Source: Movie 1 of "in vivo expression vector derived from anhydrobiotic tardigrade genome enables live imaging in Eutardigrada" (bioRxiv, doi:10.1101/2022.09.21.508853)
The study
The authors build plasmids with promoters taken from tardigrade genomes, inject them into living tardigrades, electroporate the animals, and look at where fluorescent proteins and indicators are expressed. Plasmid uptake and expression vary between cells and individuals.

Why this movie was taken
It tests a genetically encoded calcium indicator in a whole living tardigrade held between cover glasses. The species is not given in the caption; it is probably Ramazzottius varieornatus. GCaMP6s (brighter when calcium rises) and mCherry (a red protein that does not report calcium) are expressed, according to the matching figure, from the R. varieornatus actin promoter. Left panel: bright field merged with GCaMP6s (green) and mCherry (red); overlap looks yellow. Right panel: the same animal, GCaMP6s (green) and mCherry (magenta), no bright field; overlap looks whitish. Confocal microscopy. Playback is 4x real speed; no clock or scale bar is printed, and the frame interval is not stated.

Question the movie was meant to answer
Does the GCaMP6s signal change over time in the living animal, and if so, where and when, compared with mCherry?

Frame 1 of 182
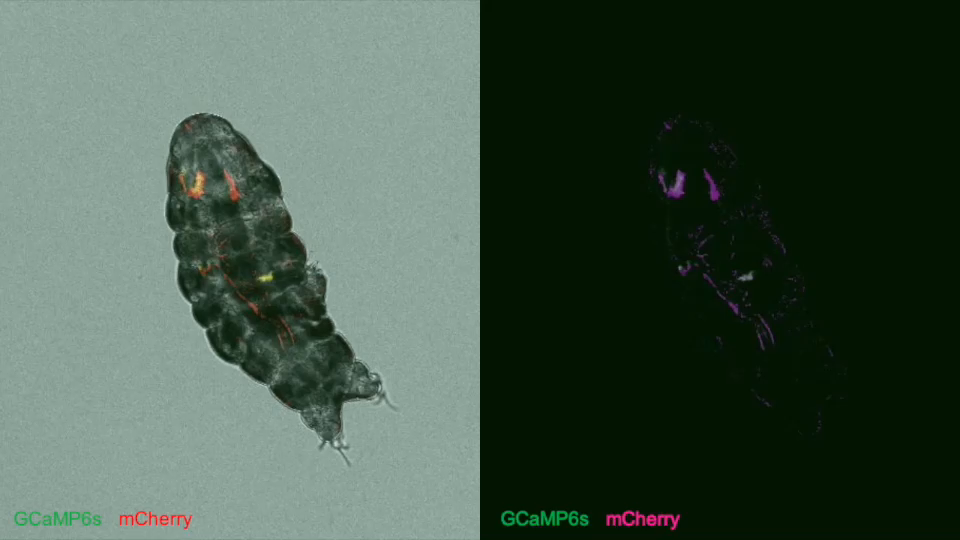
The animal is a living tardigrade in which only some cells express the two reporters, so individual cells, many of them muscle-like, can be followed in an intact body. Tardigrade body muscles are known to be slender cells anchored to the cuticle. They pull against fluid in the body cavity, which acts as a hydrostatic skeleton and helps restore the body and limbs after a contraction. Excitation raises calcium in a muscle's cytosol and triggers shortening; in a nerve cell it accompanies electrical activity. GCaMP6s should brighten with that rise, while mCherry shows where the expressing cells are and how they move.

At the start the body is extended, with the hind legs and their claws spread at the rear. mCherry marks thin, partly branched strands along the trunk, which could be muscle fibres or the processes of nerve cells, and stout elongated structures on both sides behind the head, perhaps muscles of the feeding apparatus or front legs. Most of the body is unlabelled, as expected from patchy plasmid uptake.

GCaMP6s is clearest relative to mCherry in one head structure, a small patch of the flank cell and a compact mid-trunk cell, but weak in the long strands. Those cells may hold more calcium or simply more indicator; one frame cannot separate these. A rise in GCaMP6s without a matching mCherry change would point to calcium.

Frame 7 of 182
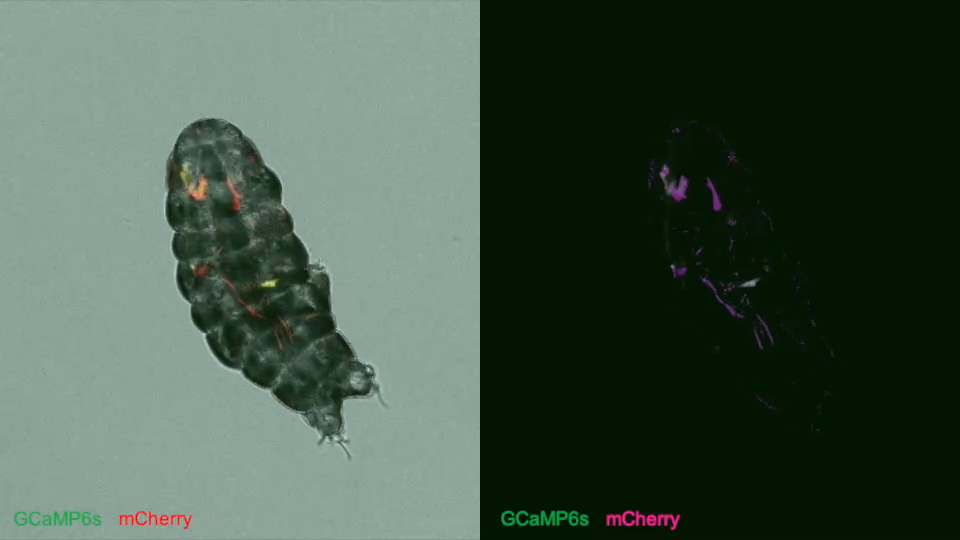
The animal is now moving actively, and one head cell gives the first candidate calcium rise. A mid-body leg quickly extends its claws beyond the trunk, holds briefly, then draws back. Body-fluid pressure probably helps push it out and leg muscles pull it in, but the leg carries no clear reporter signal, so calcium there cannot be read.

As the leg withdraws, the front end pulls back slightly. In the slender outer head structure, GCaMP6s becomes stronger relative to mCherry late in the interval, while its stout neighbour shifts toward mCherry. More indicator moving into focus should raise both reporters, so this opposite change fits calcium rising in one cell and perhaps falling in the other. Movement between the two channel exposures could mimic it, so the rise needs to persist.

The long trunk strand becomes more bent with little GCaMP6s, suggesting passive slackening as the body shortens. The mid-trunk cell narrows but stays GCaMP6s-rich, without a clear pulse.

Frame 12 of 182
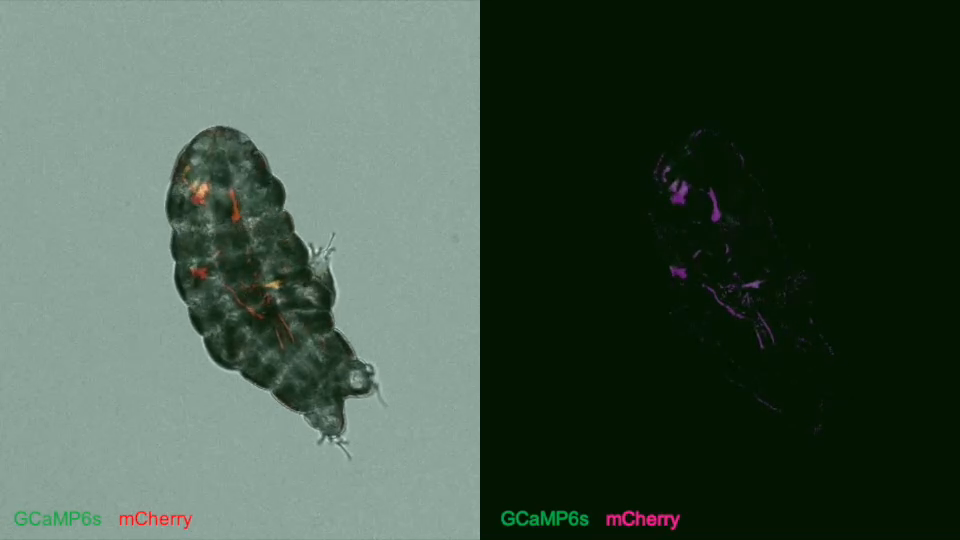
Calcium is probably falling in several cells after an earlier high, while the animal keeps one leg out. The clearest case is the mid-trunk cell: its GCaMP6s drops step by step from near parity with mCherry to about two thirds of it. Loss of focus should dim both reporters alike and leave that ratio unchanged. A gradual fall fits calcium being pumped out of the cytosol, smoothed by GCaMP6s, which is known to release calcium slowly. GCaMP6s bleaching could look similar; a later recovery would argue against it.

The flank cell also shifts toward mCherry, and the stout head cell does so slightly. The outer head cell is different: both its reporters shrink together and their ratio holds, so it probably moved partly out of focus and gives no evidence of a calcium fall.

The mid-body leg re-extends quickly at the start, just as the mid-trunk cell begins its decline, then stays out while the front end draws back. This cell lies just inside the base of that leg, so it may be a leg muscle relaxing, though one coincidence is weak evidence. Fluid displaced by the shortening front end could help hold the leg out. The long strands stay GCaMP6s-poor, giving no sign that they drive this movement.

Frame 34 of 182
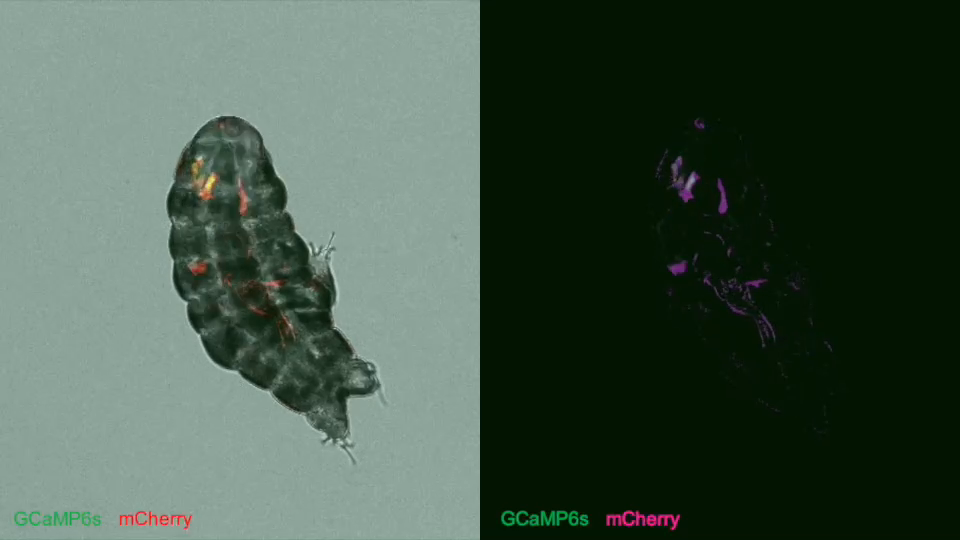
Calcium is probably rising in the stout head cell and briefly in the flank cell while it keeps falling in the mid-trunk cell, so these cells seem to be regulated separately. The front part of the stout cell becomes increasingly GCaMP6s-rich while its mCherry stays steady, and much of this comes before the head's clear forward extension, so movement alone is a weaker explanation. The outer head cell also brightens, earlier, but in both reporters at an almost constant ratio; it has probably returned to focus rather than raised its calcium.

The flank cell more than doubles its GCaMP6s within one frame as its mCherry dims, then fades over several frames back to mCherry-dominated. A fast rise, slow fall and opposite mCherry change fit a calcium pulse, with some contraction or displacement.

The mid-trunk cell declines to about a third of its mCherry without recovering, so bleaching there remains possible. The mid-body leg stays out throughout, which still fits a relaxed leg muscle.

The head finally pushes forward and its internal feeding structures become clearer. Fluid pressure from unlabelled muscles shortening elsewhere could drive this; the labelled head cells might instead move the feeding apparatus or a front leg. The trunk strands shift and bend with little GCaMP6s.

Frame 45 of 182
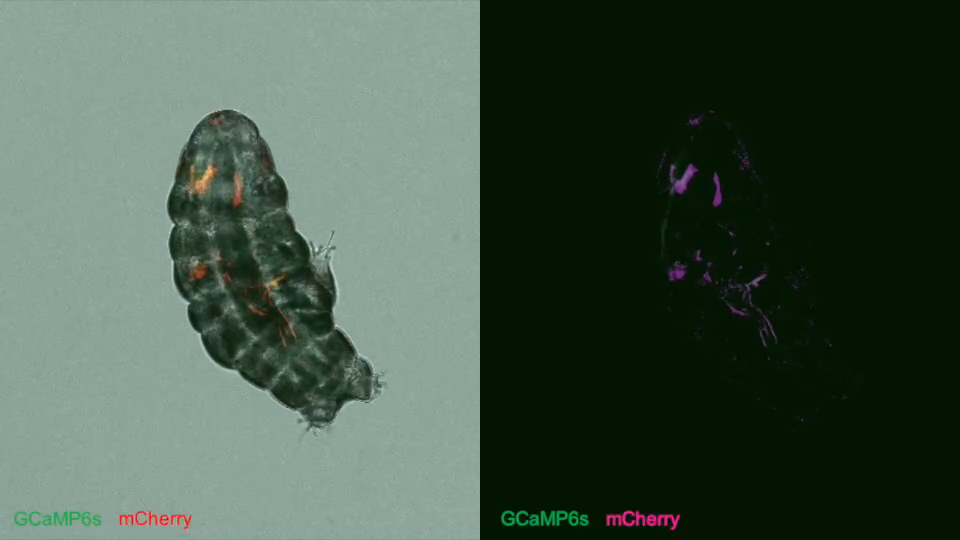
The mid-trunk cell now shows the clearest calcium pulse so far, a fast rise and slower fall. After its long decline it turns strongly GCaMP6s-rich within about three frames, stays so for about four more, then drifts back toward a mixed signal, while the neighbouring strands remain mCherry-dominated. This recovery makes bleaching an unlikely sole cause of its earlier fading. The slow fall fits calcium removal plus the slow release of calcium by GCaMP6s.

The flank cell fires two or three frames earlier and returns to mCherry-dominated sooner. Its mCherry also dims and its outline shifts, so movement contributes, but its GCaMP6s itself rises. The stout head cell slowly loses GCaMP6s relative to mCherry, probably as calcium falls.

As the mid-trunk signal climbs, a hind leg first pushes out and the mid-body leg pulls in slightly; then both hind legs rapidly draw in, the rear shortens and the mid-body leg goes fully out again. The slight pull fits the mid-trunk cell tugging on that leg, while unlabelled muscles probably move the hind legs. Fluid displaced from the rear may help the head's forward extension at the same moment.

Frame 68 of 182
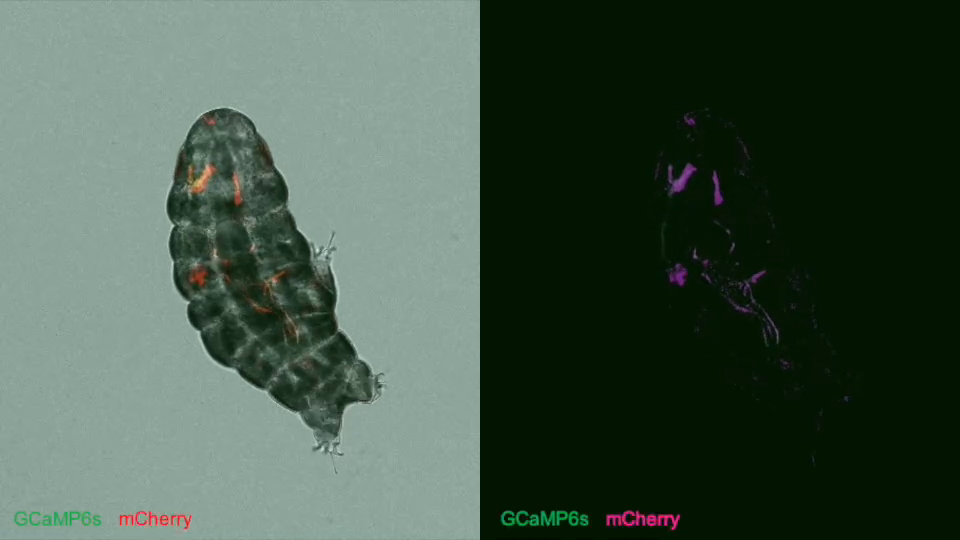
Calcium now probably rises in several separated cells at almost the same time, then clears at different rates. The outer head cell gains GCaMP6s first; the flank and mid-trunk cells then become GCaMP6s-rich together within about a frame. The stout head cell changes only slightly, and the opposite head structure and the long trunk strands stay mCherry-dominated, so a general change in illumination is unlikely. The flank cell's pulse is brief, although its altered outline suggests contraction or displacement also contributes. The mid-trunk cell stays GCaMP6s-rich longer before fading, while its mCherry persists. This second pulse further weakens bleaching as an explanation for its earlier decline.

The near-synchrony suggests shared nervous drive, so the earlier idea of separate regulation needs softening: cells may share some inputs yet differ in others.

The mid-body leg draws in a little a few frames after the mid-trunk rise and goes back out as that signal falls, for the second time, which strengthens the idea that this cell is a retractor of that leg. One hind leg instead extends around the common rise, draws in while mid-trunk calcium is still high, then extends again after it falls, so hind-leg movements follow other, unlabelled muscles and fluid pressure.

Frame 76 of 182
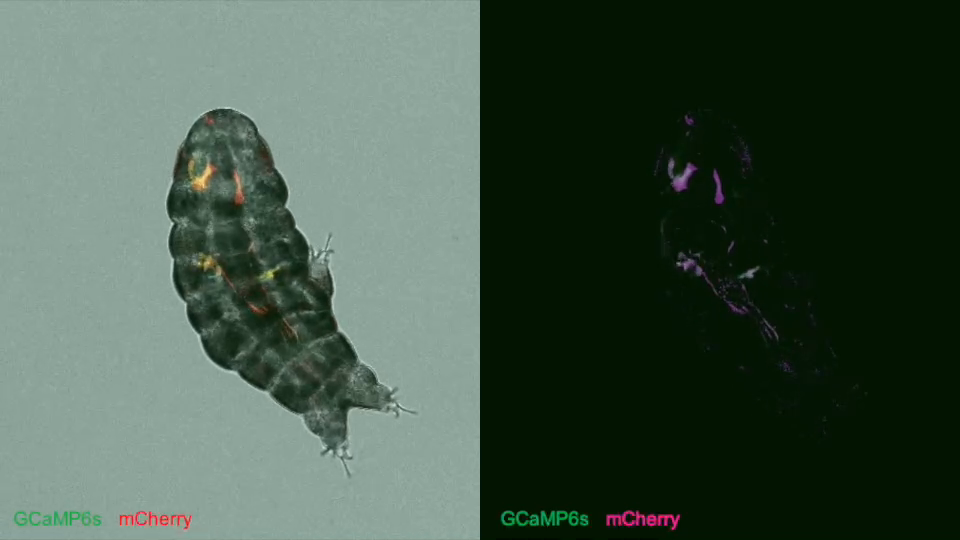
A third shared calcium episode probably begins here, and this time it starts in the head and mid-trunk, with the flank cell following. The outer and stout head cells gain GCaMP6s as the mid-trunk cell turns abruptly GCaMP6s-rich. The flank cell is still mCherry-dominated then, but it brightens in GCaMP6s a couple of frames later. All four stay high to the end, while the opposite head structure and the long strands remain mCherry-dominated. The flank cell led in an earlier episode, so recruitment has no fixed order, which fits shared nervous input with variable timing better than a signal relayed from cell to cell.

As their GCaMP6s rises, the mid-trunk cell becomes slightly more compact and the flank cell narrows and shifts forward and toward the midline. This fits calcium-triggered shortening, although tilt or loss of focus could also reduce their mCherry area. The mid-body leg begins to draw in over the same frames, as it did in the previous two episodes.

The hind leg pushes out its claws just before the mid-trunk rise and stays extended through it, so this pulse neither starts the extension nor forces withdrawal of that leg.

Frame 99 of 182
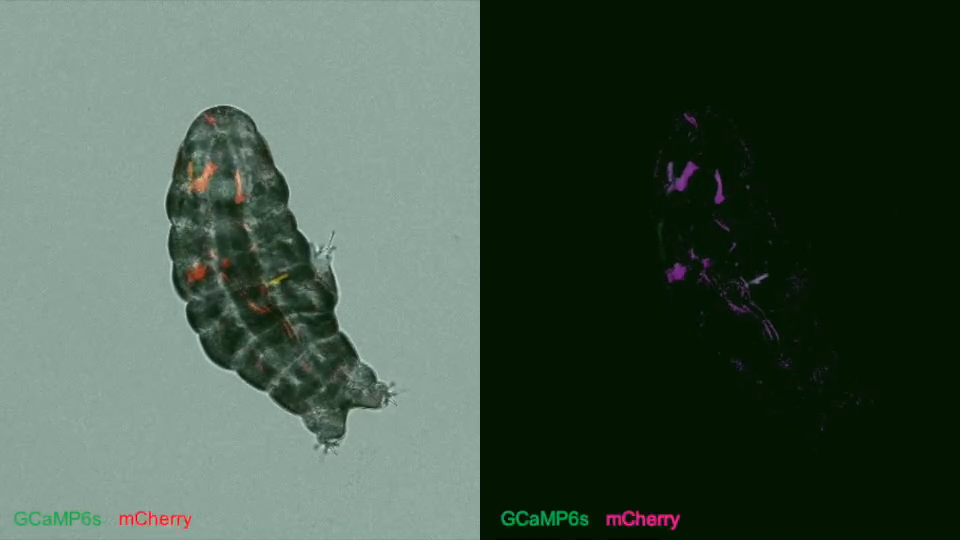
The mid-trunk cell holds its calcium high while the mid-body leg beside it is drawn in, and as that signal starts to fall the leg springs out. The leg withdraws gradually during the plateau until only its claw tips project; then, within one frame, it extends, the mid-trunk cell becomes longer, and its GCaMP6s begins to decline. A compact, calcium-rich cell with the leg in, and a longer, calcium-poorer one with the leg out, is what a leg retractor would show. Body fluid would then push the leg out as the muscle relaxes. In another eutardigrade, leg muscles are known to run from the trunk into a fluid-filled leg, some of them probably retractors (PMC6837179).

The flank cell parts ways with it: it turns mCherry-dominated, pulses again, then falls back and stays low. It is GCaMP6s-rich even after returning close to its earlier resting position, so displacement alone cannot explain the second pulse. The mid-trunk plateau may reflect continued drive, or closely spaced pulses merged by GCaMP6s's slow decay.

The stout head cell gradually becomes mCherry-dominated, while the outer head cell keeps more GCaMP6s. Late on, both hind legs quickly draw in, around the moment the mid-body leg extends, probably pulled by unlabelled muscles. New mCherry strands near the flank cell most likely moved into focus.

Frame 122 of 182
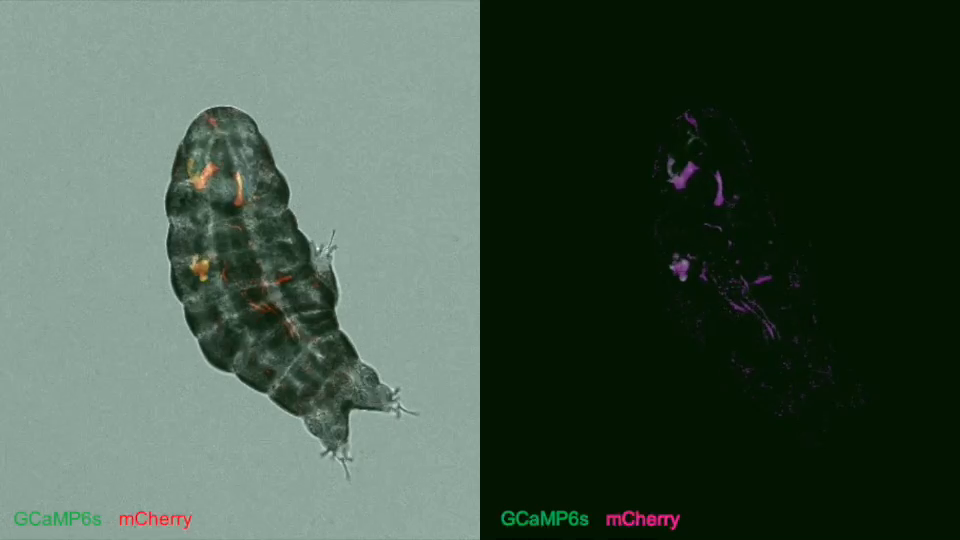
The flank cell now fires alone, showing that its calcium need not rise with the mid-trunk cell's. After staying mCherry-dominated for most of the interval, it abruptly becomes GCaMP6s-rich, roughly tripling its GCaMP6s in one frame, as its outline breaks into compact lobes closer to the midline, then starts drifting back toward a mixed signal. Its total mCherry hardly changes at the onset, so a real calcium rise with local contraction is likelier than a change of focus.

The mid-trunk cell instead finishes its slow GCaMP6s decline early, keeps its mCherry, and stays low and long through the flank pulse. The mid-body leg stays out for the whole interval, as expected if that cell is a relaxed leg retractor. Drive is therefore probably shared only in some episodes, with separate motor inputs in others.

The opposite head structure modestly gains GCaMP6s, mainly toward its front, and then loses part of it again, so its earlier mCherry dominance did not mean that it lacked a working indicator.

Both hind legs re-extend well before the flank pulse and remain out. The flank cell therefore does not start this extension; fluid pressure and relaxing unlabelled leg muscles are likelier causes.

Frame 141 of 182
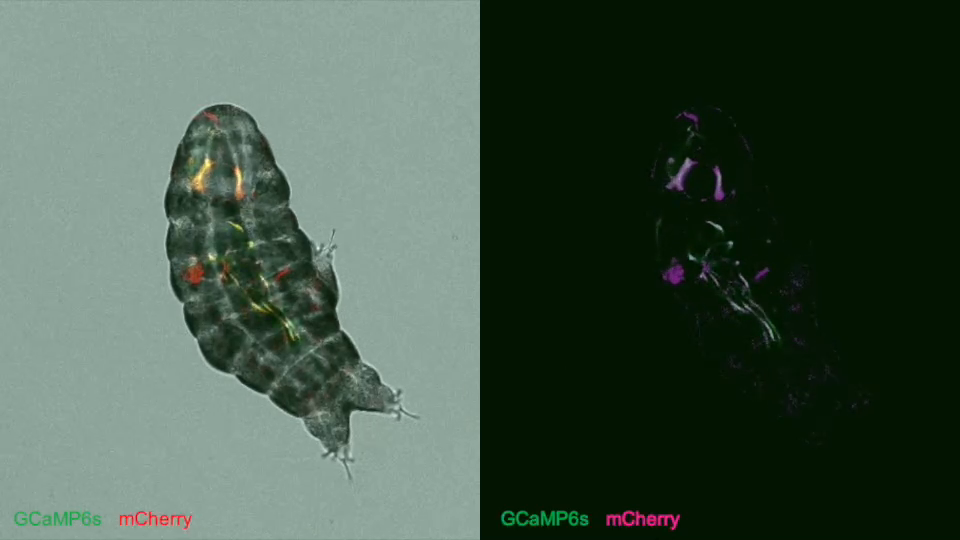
The branched trunk strands now show their first strong calcium rise, following a paired rise in the head. The stout head cell and its opposite partner become GCaMP6s-rich in the same frame, without a matching mCherry rise, and both then fade a little; the stout cell had already become straighter. A faint rounded outline between them is probably the pharynx, so they may be a bilateral muscle pair of the feeding apparatus, although front-leg muscles remain possible.

The rear strands gain GCaMP6s over the next few frames, then the network along the trunk lights up almost at once. It barely moves at first. At the same positions GCaMP6s more than doubles while mCherry rises by about half, so clearer focus can explain only part. The strands carry working indicator, so their earlier low signal probably meant low calcium.

The authors' movie legend reports GCaMP6s appearing in a neuron late in this movie, and this network is the likeliest match: thin branching processes that light up nearly together. It is therefore probably a nerve cell rather than trunk muscle, although branched muscle cells also occur in tardigrades (PMC6837179). Firing in a neuron would explain why the body and extended legs do not move.

The flank and mid-trunk cells stay mCherry-dominated, so they do not share this rise.

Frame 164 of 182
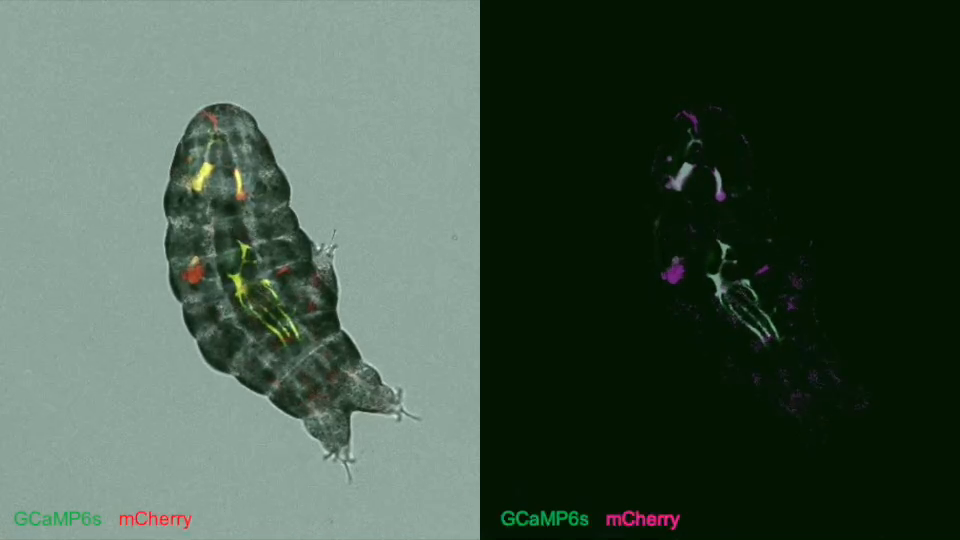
The trunk network keeps a high calcium signal while it shortens, which sits awkwardly with its being a neuron. About nine frames after the rise, its front branches draw backward and merge into a thicker GCaMP6s-rich junction, the strands behind pull straighter, and its length falls by about a fifth while the rear ends stay in place. It then shortens slightly more and lengthens again. mCherry brightens as well, so movement into focus exaggerates the thickening.

The body wall and extended legs barely move. A nerve cell with its cell body at the junction could be dragged by an internal organ such as the gut; alternatively the network is itself contractile, perhaps muscle on an internal organ. The movie cannot decide, but longitudinal body-wall muscle is unlikely.

The flank cell fires a calcium pulse just before the network's main rearrangement, as strong as its previous one, then returns to mCherry dominance except at its front edge.

The stout head cell becomes strongly GCaMP6s-rich again and stays so. Its partner rises with it, falls back partway, then recovers abruptly near the end, while its rear end stays mCherry-dominated. The pair therefore probably shares some drive without being locked together. A thin arch further forward begins to appear in both reporters.

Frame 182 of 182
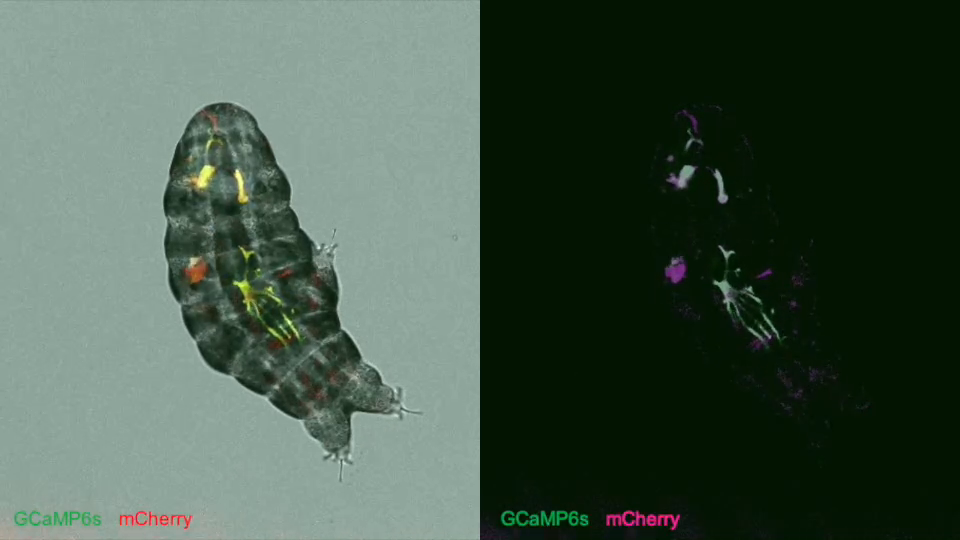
The trunk network goes through another shortening and lengthening cycle while its calcium signal stays high. Its front branches pull backward, reducing its length by about a fifth, its junction becomes more compact, and then the branches reach forward again almost to where they began, with the rear ends nearly fixed. GCaMP6s persists through this lengthening, although the junction becomes somewhat richer in mCherry. If the network is a neuron, sustained firing could hold its calcium high while an internal organ moves it to and fro; if it is contractile, the slow indicator may outlast a fall in calcium. The body outline and extended legs stay still, which favours internal tissue either way.

The flank cell fires a brief calcium pulse close to the network's greatest shortening, then returns to mCherry dominance except at its front edge. It starts 28 frames after the previous pulse, the same spacing as between the two before, so the cell may be firing rhythmically. Its previous pulse came before the network's rearrangement, so their coupling looks loose.

The stout head cell and its partner stay GCaMP6s-rich, and the partner's rear end finally joins, so its calcium rise probably spread along the cell. A thin arch around the feeding apparatus becomes clearer, but equally in both reporters, so movement into focus is as likely as a calcium rise.

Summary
Excitation raises calcium in the cytosol of muscle and nerve cells; in muscle it triggers shortening, and body fluid helps restore the body and limbs. The patchily expressed reporters let single cells be followed while the animal moved. If the file plays at about 30 frames per second, as a companion movie's legend implies, one frame is about 0.13 s of real time and the movie about 24 s.

The mid-trunk cell lost GCaMP6s by frame 34, then pulsed around frames 37–45 and 51–63 and stayed high from 70 to 96, usually with the flank cell and sometimes with head cells. Shared nervous drive probably explains these joint episodes. When its calcium was high the mid-body leg beside it was drawn in, and when it fell, most clearly at frame 97, the leg went out; it is probably a retractor of that leg. The flank cell also fired alone (frames 117, 145, 173). The head pair became GCaMP6s-rich at frame 135 and a branched trunk network by frame 141. The authors report a neuron appearing late in the movie, and this network is the likeliest match. It shortened by about a fifth by frame 152, and again around frame 174, while its signal stayed high. Hind-leg movements followed no labelled cell consistently.

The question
Yes: GCaMP6s changes repeatedly in identifiable cells without a matching mCherry change. The mid-trunk cell shows this best, fading to about a third of its mCherry by frame 34 and recovering in three later episodes, which argues against bleaching. The flank cell pulses at least eight times, rising within a frame or two and fading over roughly ten; at frame 117 its GCaMP6s nearly triples with mCherry almost steady. The head pair jumps at frame 135 with little mCherry change. In the trunk network GCaMP6s more than doubles by frame 141 while mCherry rises by about half, so focus may contribute but cannot explain all of it.

The movie answers clearly that the signal changes, where, and in what order. It answers only partly how far calcium causes movement: the mid-trunk cell and its leg are correlated, not experimentally linked, and shape and focus complicate the flank cell. Displayed intensities are not raw data.

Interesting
1. The mid-trunk cell's GCaMP6s is high when the mid-body leg is drawn in and low when it is out (frames 8–122). It may be a leg retractor, with fluid pressure extending the leg. A first brief extension came while its signal was still high, so other muscles also act. Confidence is moderate. Phalloidin staining of the same animal, or ablating the cell, would test it.

2. The trunk network, probably the authors' neuron, holds a high signal while it shortens and lengthens and the body outline stays still (frames 141–182). It may be a nerve cell pulled by a moving internal organ, or a contractile cell; compression or laser stress may also have prolonged its calcium, although low mid-trunk signal argues against body-wide overload. Confidence is moderate that calcium rises, low for identity. Neuronal and muscle counterstains and lower laser power would test this.

3. The flank cell's last three pulses start exactly 28 frames apart, about 4 s if the frame rate is right, while earlier ones are irregular and often shared with other cells (frames 24–173). A rhythmic motor input may take over when the animal is quieter. Three pulses are few, so confidence is low. Longer recordings, with motor neuron recording or ablation, would test it.

